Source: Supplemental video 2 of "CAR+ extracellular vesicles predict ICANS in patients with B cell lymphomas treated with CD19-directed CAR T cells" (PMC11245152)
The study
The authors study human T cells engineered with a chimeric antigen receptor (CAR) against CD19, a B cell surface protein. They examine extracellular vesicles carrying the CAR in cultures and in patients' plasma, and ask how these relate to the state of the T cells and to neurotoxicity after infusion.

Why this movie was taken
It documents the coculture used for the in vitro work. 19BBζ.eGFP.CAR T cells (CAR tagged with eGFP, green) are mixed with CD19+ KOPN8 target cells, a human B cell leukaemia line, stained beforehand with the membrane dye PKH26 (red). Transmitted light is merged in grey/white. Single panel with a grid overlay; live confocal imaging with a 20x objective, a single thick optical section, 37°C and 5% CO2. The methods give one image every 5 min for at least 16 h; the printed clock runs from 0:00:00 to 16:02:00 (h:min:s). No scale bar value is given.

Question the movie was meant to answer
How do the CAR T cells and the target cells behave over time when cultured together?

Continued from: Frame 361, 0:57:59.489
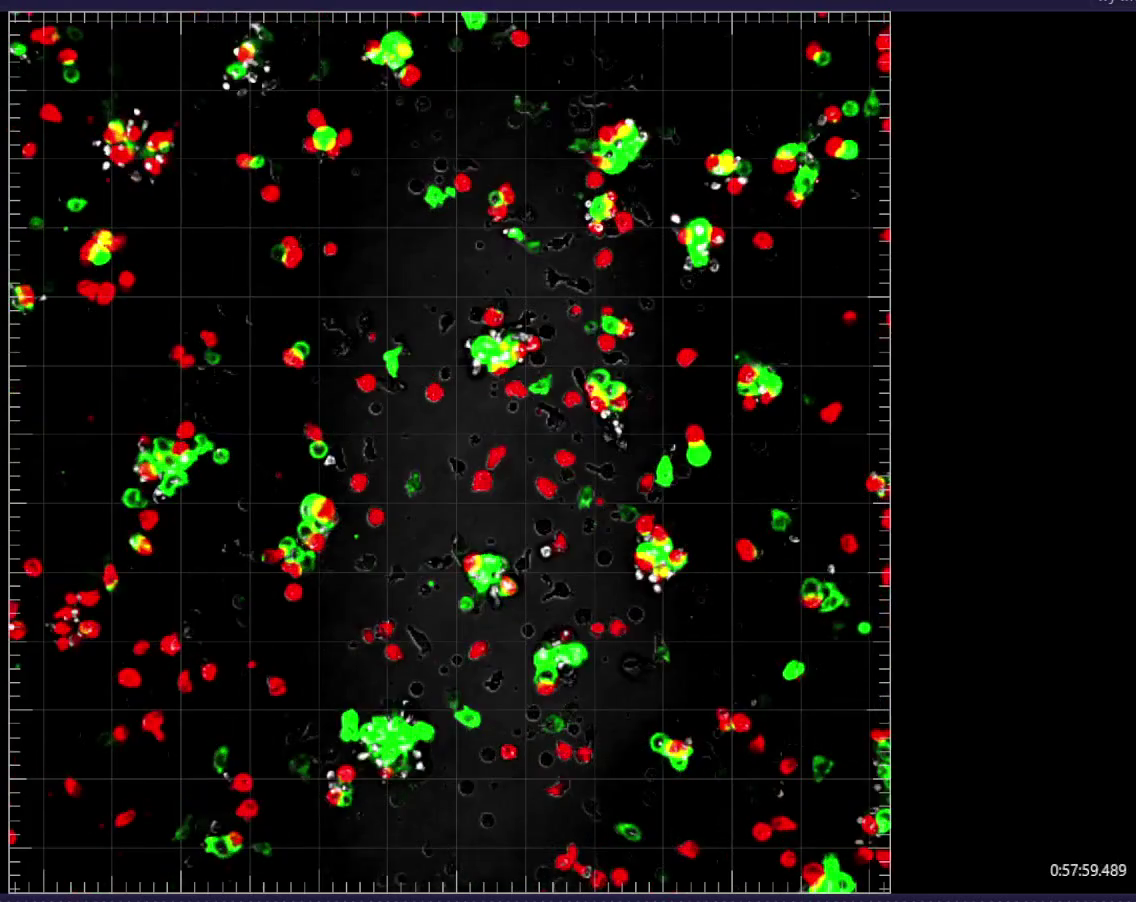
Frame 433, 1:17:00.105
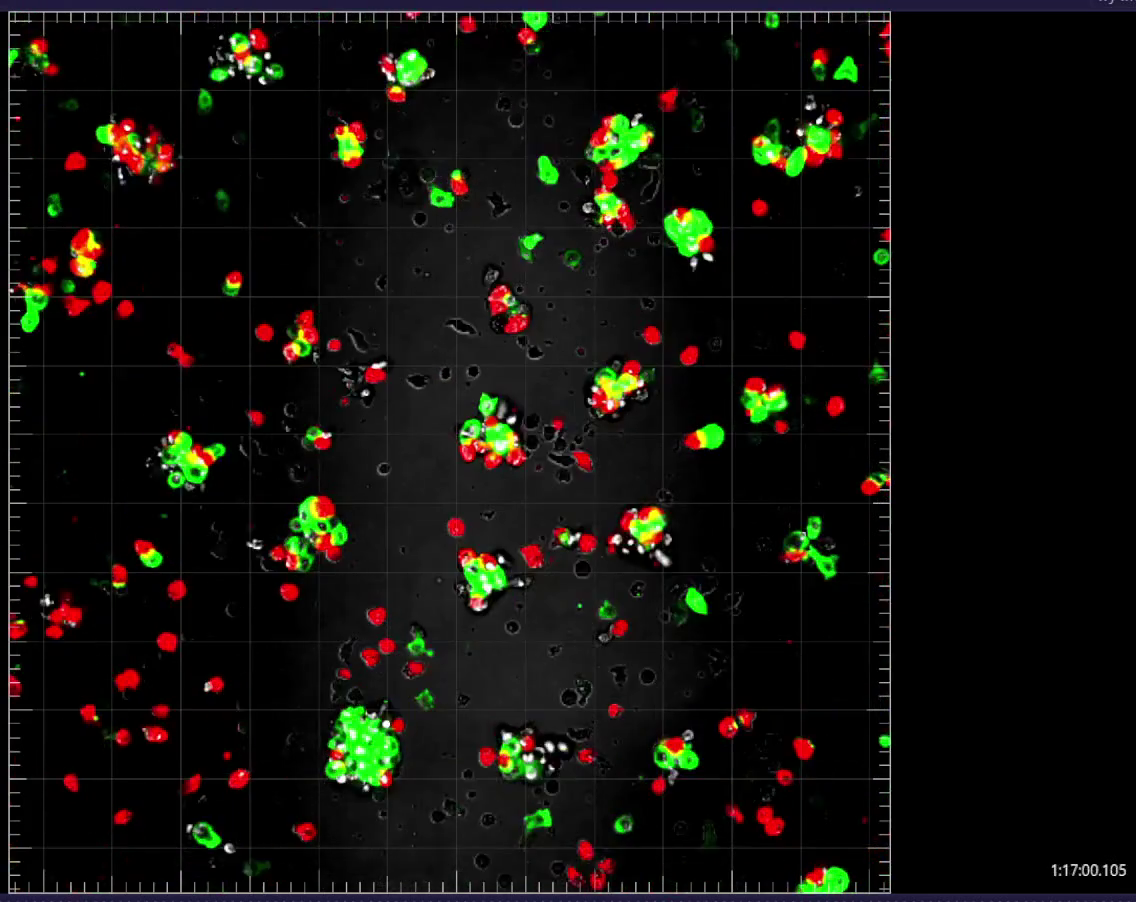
The CAR T cells are now carrying their groups into areas with free leukaemia cells and collecting them. The central cluster reshapes for about 14 minutes, then by 1:17 lies well away among former free targets, with several now around its rim. Another group crosses toward scattered targets, becomes a multi-target rosette by 1:12, then loosens. Free targets have thinned near these clusters, probably through capture more than death, since cells elsewhere remain compact. Images are now five minutes apart, so the exact order of contacts is lost.

The largest T cell cluster rounds up and appears to absorb the neighbouring conjugate. A leukaemia-rich group also gains CAR-bright T cells, so effectors reach existing target aggregates.

The single capped pair persists but turns: its signals overlap fully at 1:07, then separate with the T cell on the opposite side. This favours stacking of two intact cells over membrane transfer, with adhesion surviving the rotation.

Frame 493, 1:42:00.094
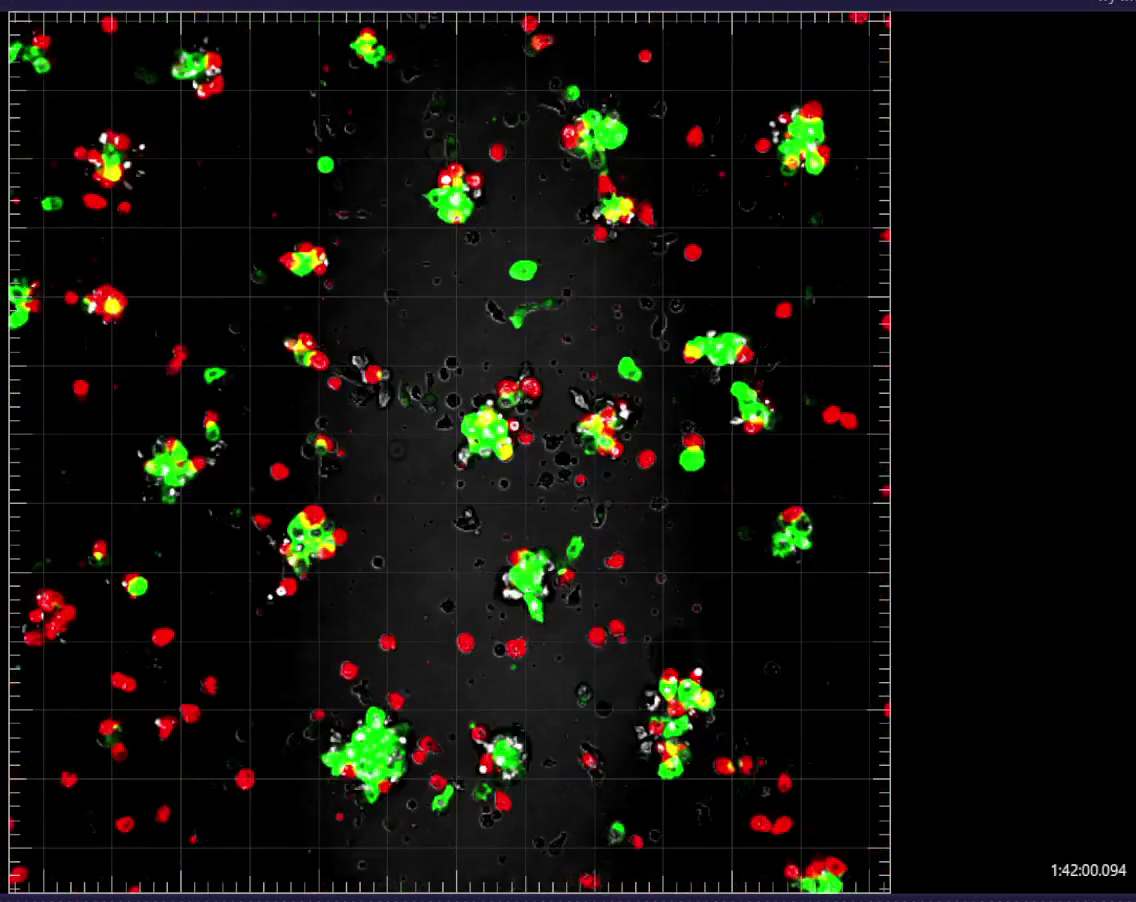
The CAR T cells are fusing mid-sized groups into fewer, larger ones while whole clusters keep migrating. A multi-target rosette travels steadily for about 20 minutes toward a smaller T cell-target group, and by 1:42 the two form one elongated chain. Two neighbouring groups become a single rosette within about five to ten minutes. Another T cell cluster crosses a long gap with a target at its edge, and now sits beside a further conjugate. In other work, engaged T cells, including CAR T cells, draw in others through their own chemokines (PMC7669268); that could guide such convergence, but chance encounters followed by adhesion would also explain it.

The largest T cell cluster changes from round to lobed as T cells push outward toward nearby targets, probably through renewed crawling. The capped pair again overlaps almost fully, then separates into an intact target and T cell, so this contact has lasted without visible killing.

A leukaemia aggregate with almost no CAR signal persists, showing that targets also cluster by themselves. Free targets are now fewer than half their starting number, mostly full-sized and compact, so removal of free cells is clear but probably still mainly by capture.

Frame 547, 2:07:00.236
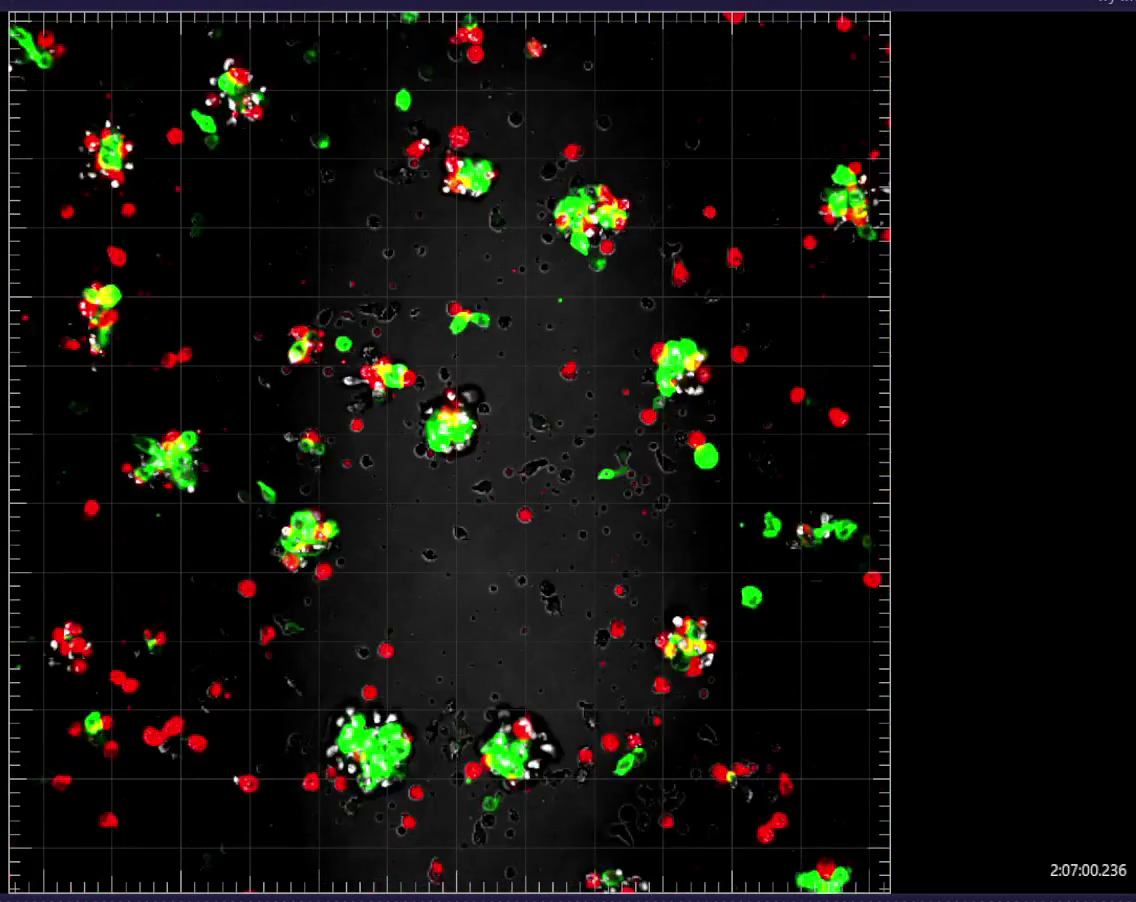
The CAR T cells are turning loosely joined groups into compact rosettes, at different speeds. Two neighbouring T cell-leukaemia groups touch by 1:52 and remain two-lobed at 2:02 before rounding up as one, while another pair merges over about 15 minutes. A migrating cluster also crosses an area of free targets, joins a second cluster by 1:57 and becomes rounded by 2:07. Fewer free targets remain along its path, probably because it gathered some. Such rounding suggests that adhesion and cortical tension pull joined cells together.

Compaction does not stop movement: the chain formed earlier rounds up and migrates toward the edge of the field, and another rosette travels far with its targets.

One T cell cluster loses its obvious target and splits into separate T cells. Release after killing is possible, but simple detachment fits equally well. The capped pair persists with both cells intact. The number of full-sized free targets is nearly steady, but small PKH26-labelled bodies, well under half a target's usual area, are now about three times as common as in the first half hour. Some targets may therefore be breaking up or shrinking, although most that remain are compact.

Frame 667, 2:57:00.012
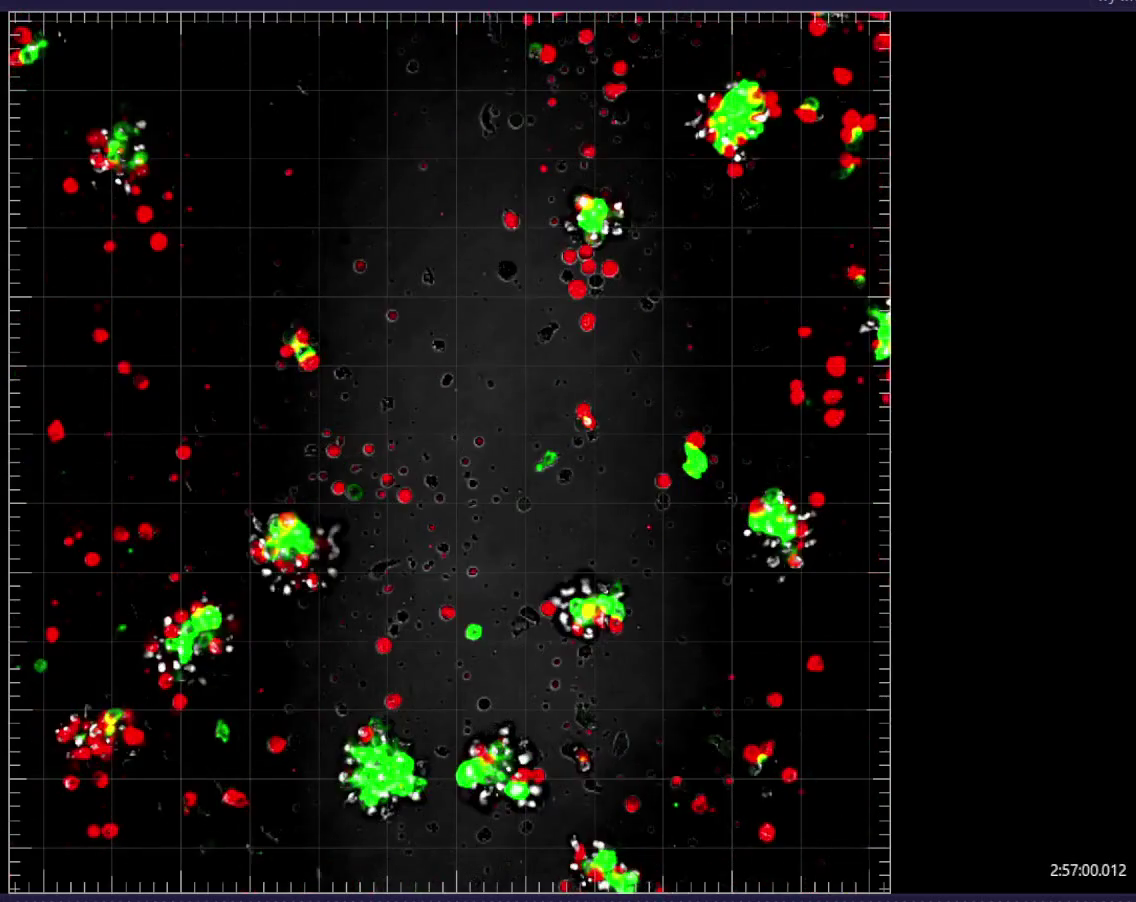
The CAR T cells are concentrating into fewer, larger rosettes, and the first sustained sign of target breakdown appears. The two central groups meet by 2:22 and fuse. The product then moves to a neighbouring rosette, lies beside it by 2:47 and forms one mass with it by 2:57. Where it had sat, it leaves a patch of PKH26-labelled bodies, several smaller than normal targets, among many small unlabelled ones. Across the field, bodies well under half a target's area roughly double to about 40, while full-sized free targets do not increase. Immobile free targets keep their size, so dye loss does not explain this. Apoptotic shrinkage and fragmentation after T cell contact probably do, though without a death marker this is inference.

On one side of the dish, two groups merge by 2:37, and a third probably joins by 2:57. Another rosette crosses about half the field without dispersing. Loose targets now drift slowly the same way, so flow may help carry it, although it moves about three times faster.

The leukaemia aggregate that lacked CAR-bright cells merges with a small T cell-target group, bringing effectors to its edge. The capped pair has lasted about two hours; a rosette passes without absorbing it, and its target still looks intact, so killing there is slow or has failed.

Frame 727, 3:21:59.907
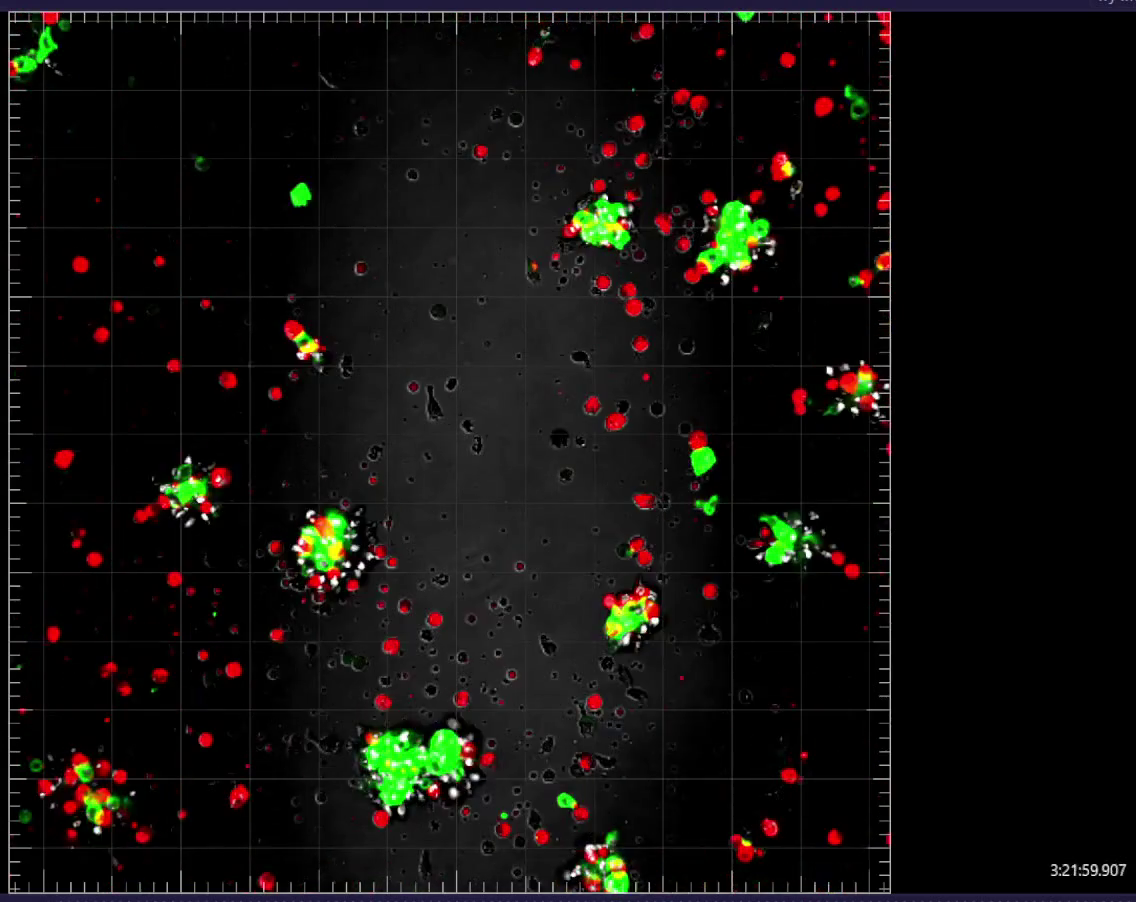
The CAR T cells are still enlarging and relocating their groups. The two large neighbouring clusters lie side by side for about 20 minutes, one repeatedly changing shape, and touch only by 3:22 as a two-lobed mass. An elongated T cell group joins a rosette by 3:02, protrudes for 15 minutes, then is drawn into its rounded body, so contact comes first and compaction later. A multi-target rosette travels steadily for 25 minutes, bypassing a small conjugate, so proximity does not guarantee fusion. Loose targets drift the same way, more than a cell diameter between images, so flow probably assists this faster journey.

One T cell group reaches the leukaemia-rich aggregate by 3:07. CAR-bright cells then sit among the targets rather than only at the edge, which would give them more contacts, although some have dispersed or left focus.

A dim T cell briefly lies beside a target by 3:07, then moves on to a stable capped pair; perhaps its low CAR favoured release, but that is a guess. Small PKH26-labelled bodies remain nearly as numerous as full-sized free targets, and many small unlabelled round bodies lie around the groups. Some targets are therefore probably broken down, while others persist compact.

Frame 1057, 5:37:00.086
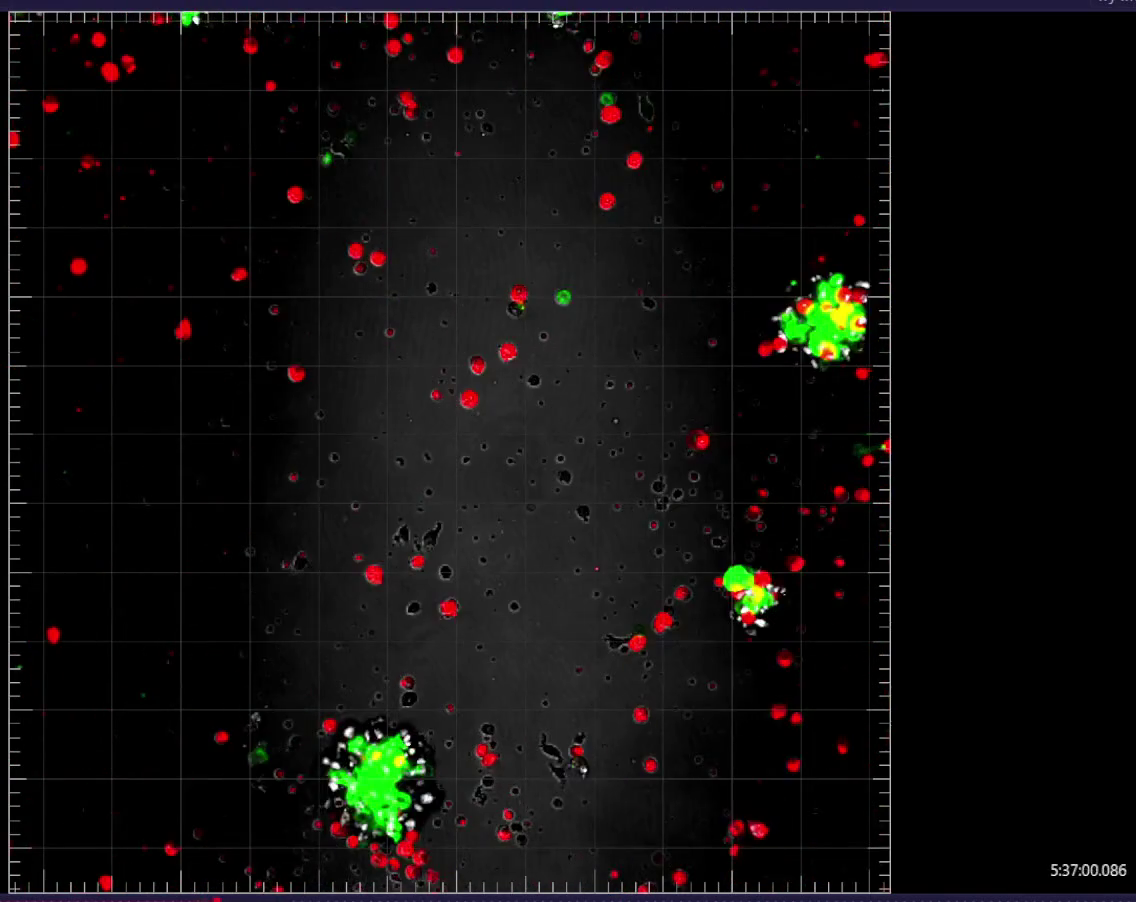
The CAR T cells have pooled into very few aggregates: of about ten groups at 3:22, three substantial ones remain in view. The two-lobed mass rounds up by 3:42, and a target-rich rosette fuses with it by 4:07, rapidly at first and then compacting more slowly. On the other side, smaller groups converge between 3:22 and 4:07, and another cluster joins them by 5:22 after moving across the direction in which loose targets drift. Active crawling therefore probably drives that approach, with adhesion and cortical tension compacting the result. Other groups left the field or dispersed, so not every loss is a fusion.

A rosette reaches a stable capped pair by 4:27 and absorbs it by 4:52, yet its bright T cell stays distinct at the edge.

In the largest mass, PKH26 within the CAR-bright core roughly halves after 4:27, while the aggregate on the other side stays rich in it. Targets in the first may be killed, displaced or covered, and without a death marker this is unresolved. Small PKH26-labelled bodies peak near 3:52 and stay common, consistent with target breakdown. Full-sized free targets fall a little, and drift across the borders contributes.

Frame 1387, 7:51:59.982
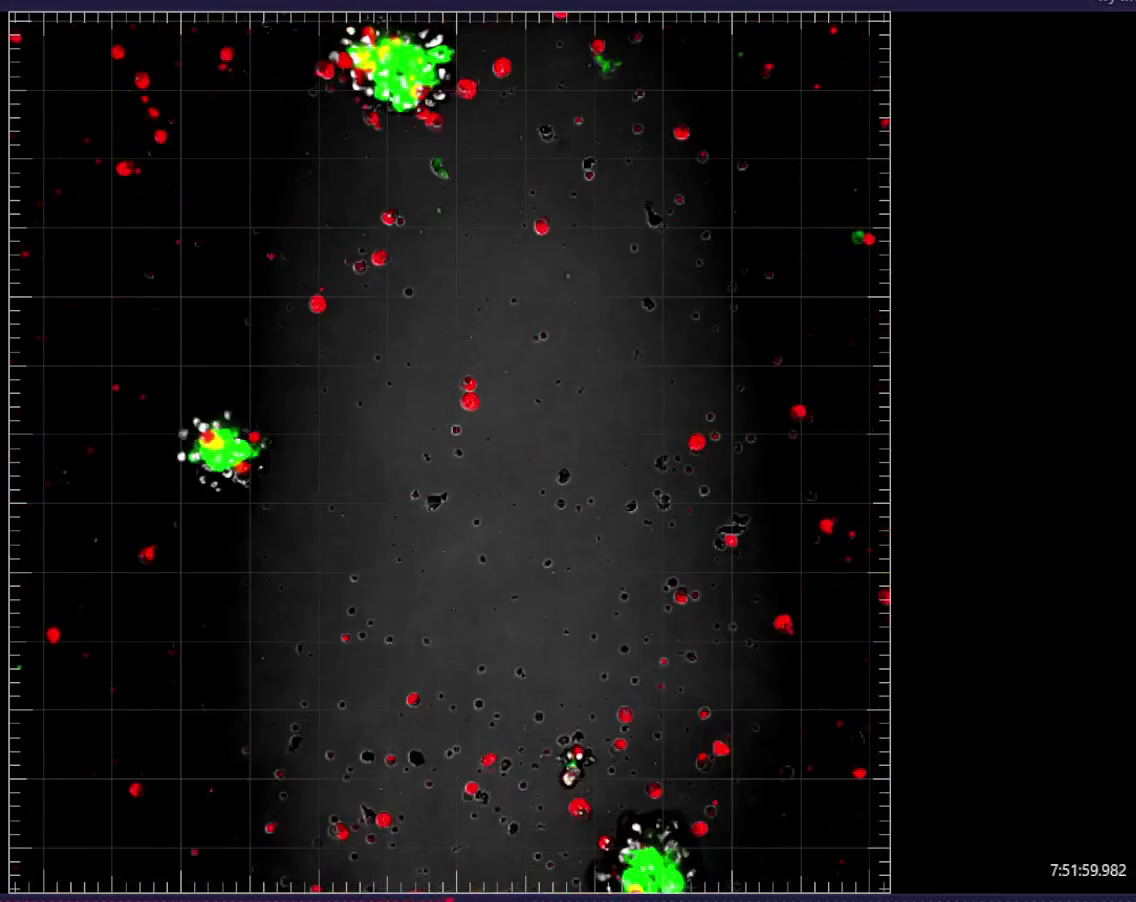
The CAR T cells now form long-lived aggregates that pass through the field, carried partly by the medium. Loose leukaemia cells all drift toward the lower border, about two cell diameters every five minutes, while others stay stuck in place, so the dish is not moving but the fluid probably is. A rosette enters from the upper border, descends in the same direction about twice as fast, meets the large mass by 7:02 and leaves it with a target-rich lobe, so the two probably fused. Its descent therefore cannot be credited to crawling alone. The largest mass instead moves sideways, across the drift, for over two hours without dispersing, which favours active migration. Its core stays CAR-bright with little PKH26, though killing, displacement and masking still cannot be separated.

Two T cells hold one leukaemia cell between them from about 5:57 until 7:02, when another descending rosette reaches the trio and apparently takes it up.

Free targets are sparser, with full-sized ones down by about half. Capture, killing and drift across the borders may all contribute. One leukaemia cell stays compact although the first rosette passes nearby, and another near the centre also persists away from T cells.

